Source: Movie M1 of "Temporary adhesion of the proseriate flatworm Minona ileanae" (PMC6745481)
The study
The authors examine how a small marine flatworm from intertidal sand attaches to and detaches from surfaces, using microscopy of its adhesive organs, which lie on the ventral side of the tail-plate, together with gene expression, RNA interference and footprint analysis.

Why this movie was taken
It is part of the basic description of the living animal. The worms, up to 4 mm long, come from a laboratory culture kept in artificial seawater and fed chopped freshwater amphipods (Gammarus fossarum). The images look like ordinary transmitted light without any fluorescent marker; no treatment is stated. The opening carries the printed label "Normal swimming behaviour"; the last usable frame is a darkened, closer view, so the film probably joins several clips. The content of later clips, the magnification, the frame interval and the playback speed are not stated, and no scale bar is seen in the two frames checked.

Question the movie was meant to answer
How do living animals move and behave under culture conditions?

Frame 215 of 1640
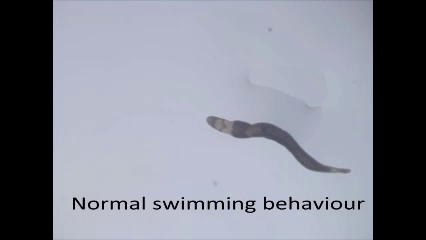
Minona ileanae is an unsegmented flatworm that moves over surfaces mainly by beating the cilia of its epidermis, as flatworms of this size generally do. Circular, longitudinal and diagonal muscles in the body wall bend, stretch and shorten it. In related flatworms, adhesive gland cells secrete glue through modified epidermal anchor cells, and a second gland type is thought to release the bond. Here such organs lie under the tail-plate, so a sand-dweller can hold against moving water and then let go. The movie sets the behavioural baseline: how an untreated animal alternates between travelling and holding on.

The worm is extended and bent into a shallow S, so its muscles are shaping the body while it is not visibly contracted or coiled. The dark trunk is probably gut and yolk glands absorbing light. The slender end is probably the head, with a pale zone where the gut stops short. The broader, blunt end would then be the tail-plate, with the pale patch and rounded body before it being the copulatory organs and the lighter trunk patch the pharynx, since this family carries both far back. Direction of travel will test that reading. One frame cannot show whether the worm is gliding or attached.

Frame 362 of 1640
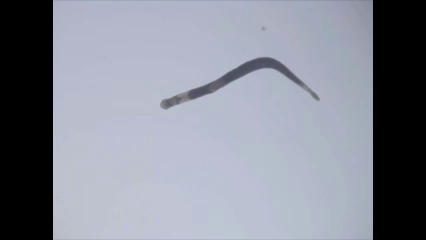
The worm is travelling with its slender end leading. Background marks on the dish slide back past it while it stays roughly in view, so the stage is probably being moved to follow it. This supports the earlier reading of head and tail-plate.

It first straightens and draws out longer and thinner, as expected when circular muscles squeeze a fluid-rich body while longitudinal muscles relax. It keeps advancing while nearly straight, with no wave passing along the trunk, so epidermal cilia probably supply most of the thrust and muscles mainly steer.

Steering shows at the end: the front half bends sharply, swinging the head to a new heading, probably because longitudinal muscles shorten on the inner side of the bend. The tail-plate now looks broader than the narrowed region before it. It may be spreading on the substrate, where its adhesive organs could anchor the turn, but a rolled body or local contraction could look the same, so attachment remains unproven.

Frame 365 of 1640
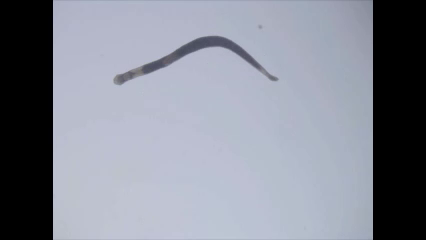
The worm keeps its turning posture while its whole body is displaced, so this interval shows little of the animal's own travel. Tail-plate and trunk shift together by about a quarter of a body length, partly sideways and toward the tail, with nearly the same direction and size. This continues a displacement that began just after the head had left the view, and it brings the animal back into the field. The dish was therefore probably moved to re-centre the worm; reversed ciliary gliding should carry the body along its own axis and is a weaker reading.

The dark background mark that barely moves does not argue against this. It also stayed still earlier, while debris on the dish streamed past, so it probably lies in the optics rather than under the worm. An attached tail-plate would travel with a moved dish, so a hold is neither shown nor excluded here.

The worm's own action is small: the trunk's bend opens slightly as longitudinal muscles probably adjust their tension, and the head tip kinks outward, probably a local flexion as it probes or steers. The tail-plate stays rounded and broader than the region before it.

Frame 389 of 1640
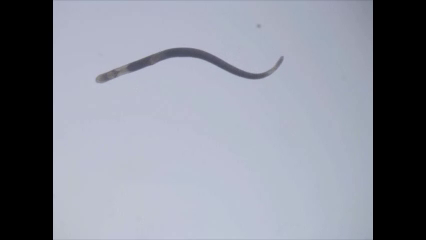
The worm redirects its front end, then reaches forward. The head swings first to the opposite side, turning the trunk's single arch into an S; longitudinal muscles probably shorten on the newly concave side while those opposite relax. The head keeps flexing, briefly opening its hook and then curling again, which fits sensory probing but could be steering alone.

Early on, trunk and tail-plate still drift rearward in the view. Backward swimming by reversed ciliary beating could do this, but so could a dish still being moved, because no debris that clearly lies on the dish is in sight to measure against.

Later the head advances while the tail-plate moves little overall, the arch flattens and the body becomes about a tenth longer and slimmer, as when circular muscles squeeze the body. The tail-plate itself changes from rounded to tapered, so its muscles probably reshape it. A brief hold followed by release would fit this order, but without a mark on the dish neither can be shown.

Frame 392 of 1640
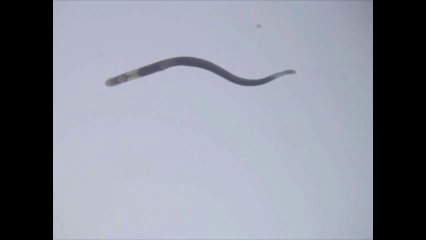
The worm unhooks its head and is displaced as a whole, with little change in overall length. Tail-plate, pharynx region and trunk all shift by about a twentieth of a body length, so the front is not simply being stretched away from a tail fixed in the field of view.

Part of this shift lies along the body, as forward ciliary gliding would produce, but an almost equal part carries the worm sideways. A gliding worm would mostly follow its own axis, so a small movement of the dish probably contributes. With no mark on the dish in sight, ciliary thrust, dish movement and a tail-plate carried along on the dish cannot be separated. The trunk bends stay nearly where they were relative to the worm, so no strong muscular wave is driving it.

The upturned head straightens, probably as longitudinal muscles relax on its concave side, which points the front end along the trunk again. The displacement comes as one jump and then a hold, suggesting uneven frame timing, so speed should not be read from it.

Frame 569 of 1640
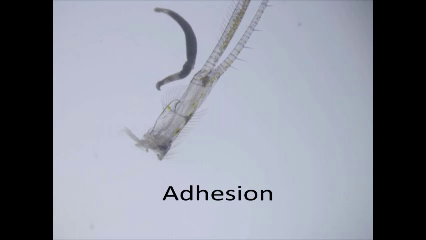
The animal appears to alternate between holding and letting go while it moves around a food item, but these notes now describe a new clip; the worm and limb overlapped only in the dissolve. Before that, the swimming worm swung its head from side to side and ended in a broad curve.

Beside a shed or chopped arthropod limb, probably from *Gammarus*, the tail-plate stays put on the dish, well away from the limb, while the head flexes at the limb's edge, as an anchored animal probing food would do. The authors label this adhesion. The head turns away and curls back first, and the tail tip is still in place when the release label appears. The tip then jumps forward by about a tenth of a body length and slides on by roughly a third more while the limb stays fixed. The pull from the turning front therefore comes before the bond gives.

As the rear comes to rest the body is shorter and the tail tip hooks, probably by muscles pressing the ventral adhesive organs down; adhesion is labelled again at this point. The hook could also be bending without attachment, and neither glue nor its release is visible.

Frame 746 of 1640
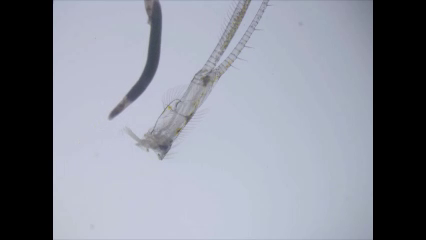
The first worm holds on by its tail-plate, shifts its grip, then leaves. For more than half the interval its hooked tail tip stays put beside the unmoving limb while the trunk ahead unbends and the front reaches out of view. This strengthens adhesion over mere bending, my earlier alternative. As release is labelled the rear straightens and the tip creeps about a twentieth of a body length toward the trunk, but it then hooks and flares again and rests, so the first letting-go is only partial. Muscle pull alone or a glandular releasing step could break the bond; these frames cannot tell.

A pale projection grows from the pharynx region, points rearward and travels with the body. It is probably the protruded pharynx, which also points rearward in a related proseriate (PMC4407785), although no food is seen entering.

A second worm arrives head-first. It did not trigger the first loosening, which precedes it, but its head then slides along the resting tail and the tail finally pulls free within a few frames. Touch may therefore have prompted the departure, though this is a single case. The newcomer then glides through with a straight, tapered tail and no visible hold.

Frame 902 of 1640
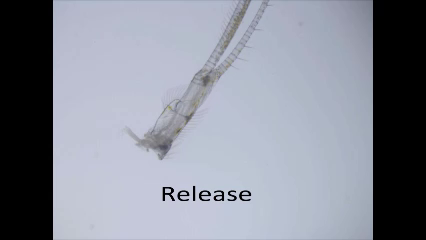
The second worm, which was gliding freely in the last note, now attaches by its tail-plate, holds on, then leaves. Its tapered tail first trails steadily behind the body; while still moving, the tail tip hooks and broadens, and only then stops as a blunt, flared end. Muscles probably flatten the tail-plate, bringing its ventral adhesive organs against the dish. This hold is clear of the limb, so the worm does not need to grip food.

The tail tip stays put for about half the interval while the trunk swings to a new angle. The visible rear trunk thickens as the tail-plate flares further, then becomes slimmer and the tail-plate narrows. Longitudinal shortening followed by stretching would explain this and would load the bond. A fixed tip under a moving trunk makes adhesion more convincing than shape alone.

Letting go has a visible order: the flared corners fold in while the tip is still fixed, the end rounds off, and as release is labelled the tail begins to slide away along the body axis, leaving the view within a few frames. Folding in before sliding fits muscles peeling the edges first, but does not exclude a glandular releasing step.

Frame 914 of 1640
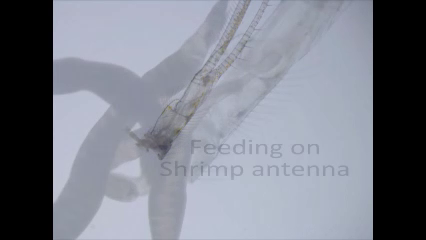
This is a dissolve from the release clip into one labelled "Feeding on Shrimp antenna", so the appearance of new bodies is neither arrival nor crowding over time. The old appendage stays still with no worm beside it. In the new clip one worm is already active: the trunk nearest the viewer starts curved to one side and straightens as it fades in, while the others keep their places.

The new clip shows several worm bodies, or loops of worms, crossing beside a bristled, translucent appendage seen at higher magnification. Its bristled, arched plate and pigment spots resemble those of the earlier limb, so it could be the same one. Chemical cues leaking from broken arthropod tissue probably drew the worms together, although how they gathered is not shown. Flatworms of this kind feed by pushing a muscular pharynx out through the ventral mouth and drawing in soft tissue, so a cut antenna could give access past the cuticle. A dim band runs from the worms into the appendage and might be an inserted pharynx or a slender body end; the overlapping images prevent a choice. Ingestion and tail-plate adhesion during feeding therefore remain to be shown.

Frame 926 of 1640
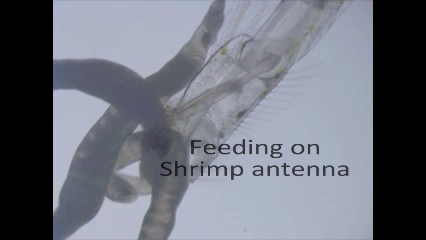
The worms stay clustered at the broken base of the antenna, and one of them works its trunk while the others mostly hold position. Its end nearest the appendage stays in place as the trunk behind bends sideways and develops a narrower stretch beyond a swollen part. Longitudinal muscles probably shorten on the inner side of the bend while circular muscles squeeze locally. This could pull on the food or push the front further in, but neither effect is visible, and the antenna does not move.

As the dissolve clears, the band inside the antenna proves to be at least two strands that converge at the broken base. One ends bluntly partway in. A fainter one passes it, crosses into the next segment and has a broad end that appears rounded and then wedge-shaped. Such a change favours protruded pharynges over the antenna's own muscle, but the fading images make the outline uncertain, so ingestion is still unproven.

Pale patches repeated along one trunk are probably gaps between, or follicles among, the serial gut pouches and gonads. A tapering, pale end with a dark body lies beside the antenna; it may be a tail-plate, but no adhesion is shown.

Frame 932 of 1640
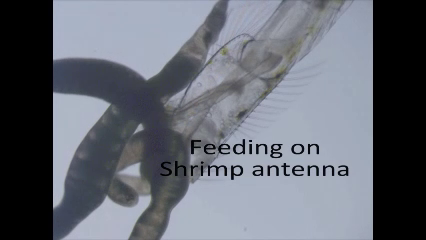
At least two worms are now squeezing their trunks while the parts nearest the broken antenna stay put, so this is no longer one animal's movement. The nearest worm keeps its swollen part against the food while the trunk beyond it swings further aside and narrows into a distinct waist. In the neighbouring worm a notch also deepens beyond a wide stretch, although its row of pale patches hardly moves. Circular muscles probably tighten at each waist, pushing fluid and gut contents into the swelling. This could pump swallowed food along the gut or brace the body for pulling, but no food is seen moving and the antenna is not dragged.

The tapering pale end slides slightly outward along the antenna, probably stretching, so it is not firmly attached there. My last note assumed the end at the food was the front; with a pharynx set far back, it could equally be the rear trunk. Inside the antenna the nearer, blunt strand barely changes and the deeper one keeps its wedge-shaped end across the joint. So short a pause cannot favour host tissue over a working pharynx.

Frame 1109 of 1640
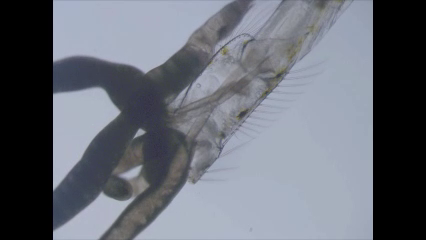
The worms keep their place at the broken antenna and send squeezes along their trunks, so the waists in my last note were moments in travelling waves. In the upper worm a constriction runs from the outer trunk toward the food, where the body swells; later one runs outward, away from the food; then another runs inward. Each crosses the visible stretch, about one and a half body widths, in roughly 35 frames. The patch-bearing worm shows two constrictions that also run inward. Circular muscles contracting in sequence would do this, moving fluid and gut contents both toward and away from the feeding end, so this is not a one-way pump. The nearest worm loses its waist, stretches thin, shortens until its gut-like interior looks scalloped, then slims again.

Inside the fixed antenna cuticle the deeper strand's end alternates between a rounded bulb and an open flare just beyond the joint. A muscular pharynx opening and closing its tip would explain this better than host muscle tugged by sucking worms, making feeding more convincing, though no food is seen entering a gut.

The tapering pale end shortens and then lengthens along the antenna, so it is still not anchored. If it is a tail, the pharynx region would lie near the opening, as feeding requires.

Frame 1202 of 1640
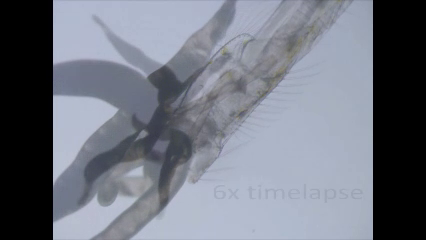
The worms are still feeding at the broken antenna, and protruded pharynges explain the strands inside it far better than host tissue. Three tubes can now be told apart. The deepest ends beyond the joint and alternates between a rounded bulb and an open flare. A second ends in a dark, blunt tip partway in. A third rises from the lowest worm, crosses behind the second, and its tip appears as a side lobe that opens into a two-pronged flare and then rounds into a cap. The cuticle stays fixed throughout. Tugged host muscle would be drawn toward the opening rather than open and close at its inner end, so three pharynges are probably feeding together. Swallowing is still not visible.

In the upper worm an inward-running constriction reaches the feeding end and dies out. The patch-bearing worm broadens until its patches separate, forms a waist farther from the food, then slims again. Both fit circular and longitudinal muscles shifting fluid and gut contents.

The abrupt appearance of slender and hooked worms is a dissolve into a clip labelled 6x timelapse, not arrivals or shrinkage. The matching antenna suggests the same meal at another time; its movements must be read as sped up.

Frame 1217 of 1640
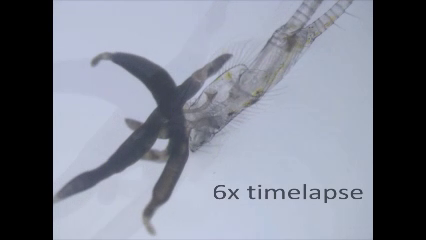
At least three worms are feeding side by side at the broken antenna, each probably plugged in by a pharynx set far back. Three long, dark fronts with pale, curling tips radiate outward, while three short ends with pale patches, the likely copulatory region and tail-plate, lie on the other side of the junction. This layout settles my earlier doubt about which end faced the food: the mobile waists were in the front trunk, not the rear.

The fronts flex independently while the junction stays at the opening. One unfolds, lengthens, then hooks its tip the other way; another extends and shows a waist that later reappears nearer its tip; the third broadens into an arch. Opposed longitudinal and circular muscles probably shift fluid and gut contents along the trunk, but sixfold speed exaggerates their vigour, and broadening alone does not show filling.

Inside the stationary cuticle, a curved strand from the opening ends in a flare that changes angle, strengthening the pharynx reading. Swallowing remains unseen.

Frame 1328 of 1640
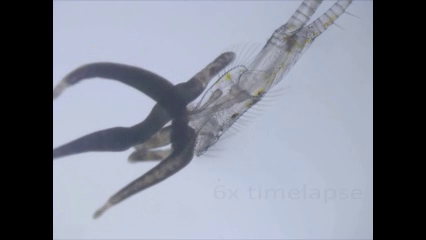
Three worms are now probing inside the antenna with separate pharynges. Three pale tubes lead from the opening where the bodies meet. The shortest keeps its place, its tip alternating between a narrow flare and a rounded club. A middle one, partly hidden, ends deeper in and also opens and rounds off. The stoutest first shows a rounded end partway in, then elongates stepwise until it reaches the joint at the far end of the segment, its tip flaring and rounding on the way, while the surrounding cuticle hardly moves. Independent lengthening and tip reshaping make tugged host muscle unlikely. Circular muscles in the pharynx wall probably extend it, while longitudinal muscles shorten or steer it, letting the worm reach tissue its body cannot. Opening and closing of the tips would suit sucking, but no food is seen travelling along any tube.

The fronts keep working out of step: one thins, thickens, then arches out long; another bends, shortens to a bulbous end, then stretches again; the paler third shortens with a waist and re-extends. With no shared rhythm, each worm probably drives its own movements. The exposed tail-plate turns from pointed to blunt without a demonstrable hold, so the pharynges may provide much of the anchorage.

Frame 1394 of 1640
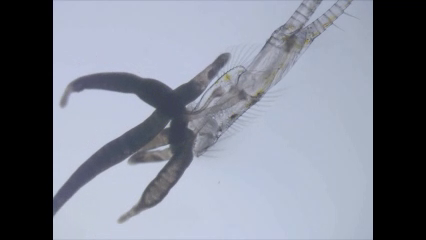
The worms stay plugged into the antenna, and the deepest pharynx reaches a new place: after flaring repeatedly against the joint at the segment's far end, its tip pokes through as a rounded cup into the next segment, then flares at the joint again. A muscular tube that narrows to pass a gap and spreads to work or grip tissue would do this, opening a fresh supply to the worm. The middle tube stays spread just short of the joint, and the shortest one's tip narrows, rounds into a club, then flares and bends, probably working tissue loose.

The paler worm's front repeatedly stretches slim, then swells near the feeding junction, at mid-trunk or nearer the head, where the pale patches inside spread apart. Circular muscles probably squeeze fluid and gut contents along it. A squeeze like those seen at normal speed would cross the trunk in only a few of these sped-up frames, so the successive swellings may belong to different waves and give no direction.

The other fronts swing, shorten and re-extend, yet the junction and the two lower tail ends barely shift. The swinging is therefore absorbed by the flexible trunks, though tail-plate adhesion still cannot be separated from pharyngeal anchorage.

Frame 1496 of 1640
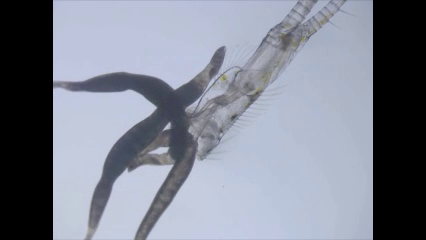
The worms keep feeding, and the deepest pharynx establishes itself in the next segment of the antenna. Its rounded end passes the joint again and again, at first flaring back at the joint and later opening and closing wholly beyond it. The middle tube stays spread on the near side of the joint. The shortest changes from flare to club, darkens, then bends toward the others, probably working a shared pocket of tissue. The three tubes thus divide the antenna's length between them, though no food is visible in any.

The paler worm repeats its trunk cycle: its front swells near the feeding junction and stays slim beyond, draws out long, then shortens with the swelling behind the narrow head before stretching again. Circular muscles probably displace fluid and food, but the sped-up samples skip steps, so the direction stays open.

The darker neighbour's head reaches the paler one's, then swings well away, shortens with a waist and returns. This could be chemical or tactile probing, but neither worm lets go, so contact, if it occurred, did not disrupt feeding.

The upper tail-plate tapers and tilts, so it is probably unattached. The antenna also pivots slightly, perhaps because the worms' pulling now reaches it through their pharynges.

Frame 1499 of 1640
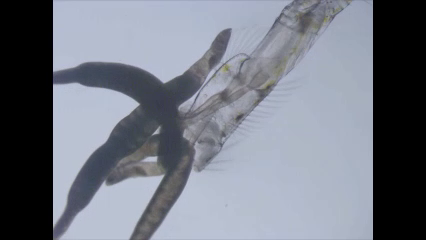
The worms carry on feeding. The apparent growth and spreading of everything at once, antenna included, is an abrupt change of magnification, not swelling or pulling. Allowing for that, the antenna keeps its angle, the bodies still meet at its opening and the lower tail ends hold their place, so the animals are probably only moments further into the same meal.

The fronts do change shape. The darker worm gains a shallow waist partway along its front, and pale patches become visible in the broader stretch between that waist and the feeding junction. Its neighbour arches more evenly, with a sharper shoulder before the slim head. Circular muscles probably tighten locally and displace fluid and gut contents, but two postures across a jump give no direction.

The deepest pharynx remains inserted beyond the joint, its end rounded and cup-like, while the other two end on the near side, one spread close to the joint and one dark and blunt partway in. All are probably still pressing into tissue. Swallowing is not visible.

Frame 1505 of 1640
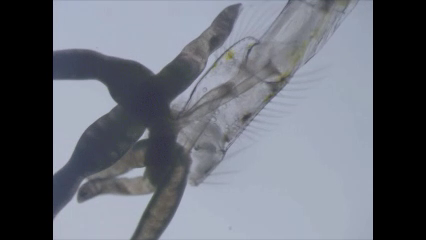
The worms keep feeding, and the pharynges work their tips while staying in place. The deepest, lying beyond the joint, turns from a rounded cup into a flared, forked-looking end without advancing; the shortest becomes smoother and rounder and perhaps draws back slightly; the middle one stays spread, faintly, on the near side of the joint. Muscles in the pharynx wall probably widen and close the tip in alternation, as tearing or sucking would require, though swallowing is still not visible. The overall enlargement is a second step in magnification.

The two dark fronts both swell next to the feeding junction. The lower one first has a narrow neck there with a broader trunk beyond; the swelling then lies at the junction and the waist farther out, with pale patches spread apart. Its neighbour changes from an even arch to a bulging base with a narrowing beyond. A squeeze running inward along the trunk would heap fluid at the base in this way, as happened at normal speed, but newly swallowed food entering the gut could also swell it.

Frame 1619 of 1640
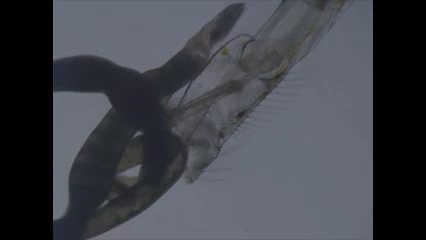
The worms are still feeding when the film fades out: none withdraws, and the pharynges stay inserted. The deepest one, its tip in the next segment, repeatedly opens into a broad flare, rounds off and flares again, while the shortest keeps its dark, club-like end with only slight shifts; a third strand still enters from the lowest worm. This fits muscular tubes working on tissue, but swallowing was never seen.

The lower dark worm loses its waist, then bends its front sharply and lays it across the paler worm's, probably as longitudinal muscles shorten on the inner side. The paler front broadens, slims, swells again mid-trunk with its patches spread, and slims once more. The squeezing recurs, but at this speed its direction cannot be followed.

As the dark front swings past, one lower tail end folds aside, so its tip is not firmly glued; my note that these tail ends hold their place needs that correction. The antenna and feeding junction shift together toward the worms by about a twentieth of the antenna's width, perhaps pulled. With at least one tail tip free, the pharynges probably provide much of the hold during feeding.

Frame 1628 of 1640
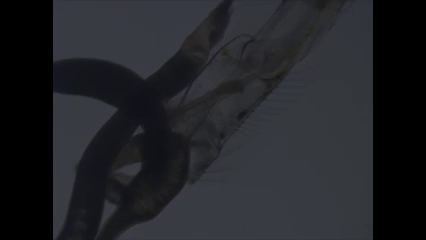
The worms keep feeding as the film fades, and two fronts change shape in opposite ways while their bases stay at the antenna's opening. The lower dark worm goes from broad to slim and straightens early on, as expected when circular muscles squeeze its length. Later the paler worm, until then long and fairly even, swells near the feeding junction and narrows beyond it, where its gut-like interior shows as radiating pleats. Tightening around the outer part could drive fluid and gut contents back toward the base, like the inward-running squeezes seen at normal speed; fresh food filling the gut is also possible.

The upper tail-plate repeatedly tapers, broadens and tilts, then stretches outward, so its tip is not firmly glued. The lower tail ends are mainly uncovered and hidden again by the fronts, so their hold cannot be judged. The antenna stays nearly still and pharyngeal tubes remain inside, but fading hides fine tip movements and swallowing remains unseen.

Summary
*Minona ileanae* combines gliding, reversible holding and feeding through a protrusible pharynx. In frames 215–392 one worm travels with its slender head leading, best shown early on, when debris on the dish slides back past it. No strong trunk wave drives it, so epidermal cilia probably provide the thrust while body-wall muscles steer and stretch it.

In frames 569–902 two worms near an arthropod appendage hold by the tail-plate and then leave. The tail tip stays put while the trunk moves, and it hooks or flares as it takes hold. Before frame 746 a first loosening is only partial, and the tail leaves after a second worm's head slides along it. Before frame 902 the flared corners fold in before the tip moves. Glue and its release are not visible, so a glandular step and muscle pull cannot be separated.

In frames 914–1628, partly at 6x timelapse, three worms feed at a broken antenna. Three tubes, very probably pharynges, enter it; their tips alternate between a rounded club and an open flare. During the timelapse the deepest pushes through a joint into the next segment (frames 1394–1496). The antenna's position late in the timelapse matches that in the close-up clip, so the close-up was probably filmed after it. Swallowing is never seen, and no real-time intervals are given, so speeds cannot be stated.

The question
The movie answers the question partly. It clearly shows untreated worms travelling head-first and turning sharply (frames 215–392), holding and releasing the tail-plate (569–902), and feeding in a group with inserted tubes (914–1628). The holds are on the dish beside the appendage, so holding does not require gripping food.

Mechanisms remain inferred: cilia, glue and glandular release are below what these images resolve. A whole-body shift between frames 362 and 389 is probably the dish being re-centred, because the still mark behind it is not on the dish; it is not evidence of backward swimming. Only a few animals appear, in joined clips, so how often each behaviour occurs and how one leads to another in the same worm are not shown.

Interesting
Three worms feed through one break, and their tubes move independently and end at different depths (frames 1202–1619). Sharing an opening may give access to tissue behind cuticle, and a tube that passes a joint reaches further still. I am confident of pharynges, less so of any benefit. Compare intake of dyed food by single and grouped worms on intact and cut antennae.

In the close-up, constrictions travel along the feeding worms' trunks (frames 932–1202). In the upper worm two run toward the food and one runs away; two in its neighbour also run toward the food. Circular muscles may stir fluid and gut contents rather than pump them one way. The travel is measured; the function is a guess. The timelapse is too coarse to follow it. High-speed imaging with fluorescent food, compared with unfed worms, would test this.

During feeding, the upper tail-plate tapers, tilts and slides, and one lower tail end folds aside (frames 1109, 1496, 1619, 1628), while the bases stay at the opening. The pharynx may therefore replace tail adhesion as an anchor. I am moderately sure those tips were free. Footprint staining beneath feeding worms, or feeding after RNA interference against adhesive proteins, would test this.

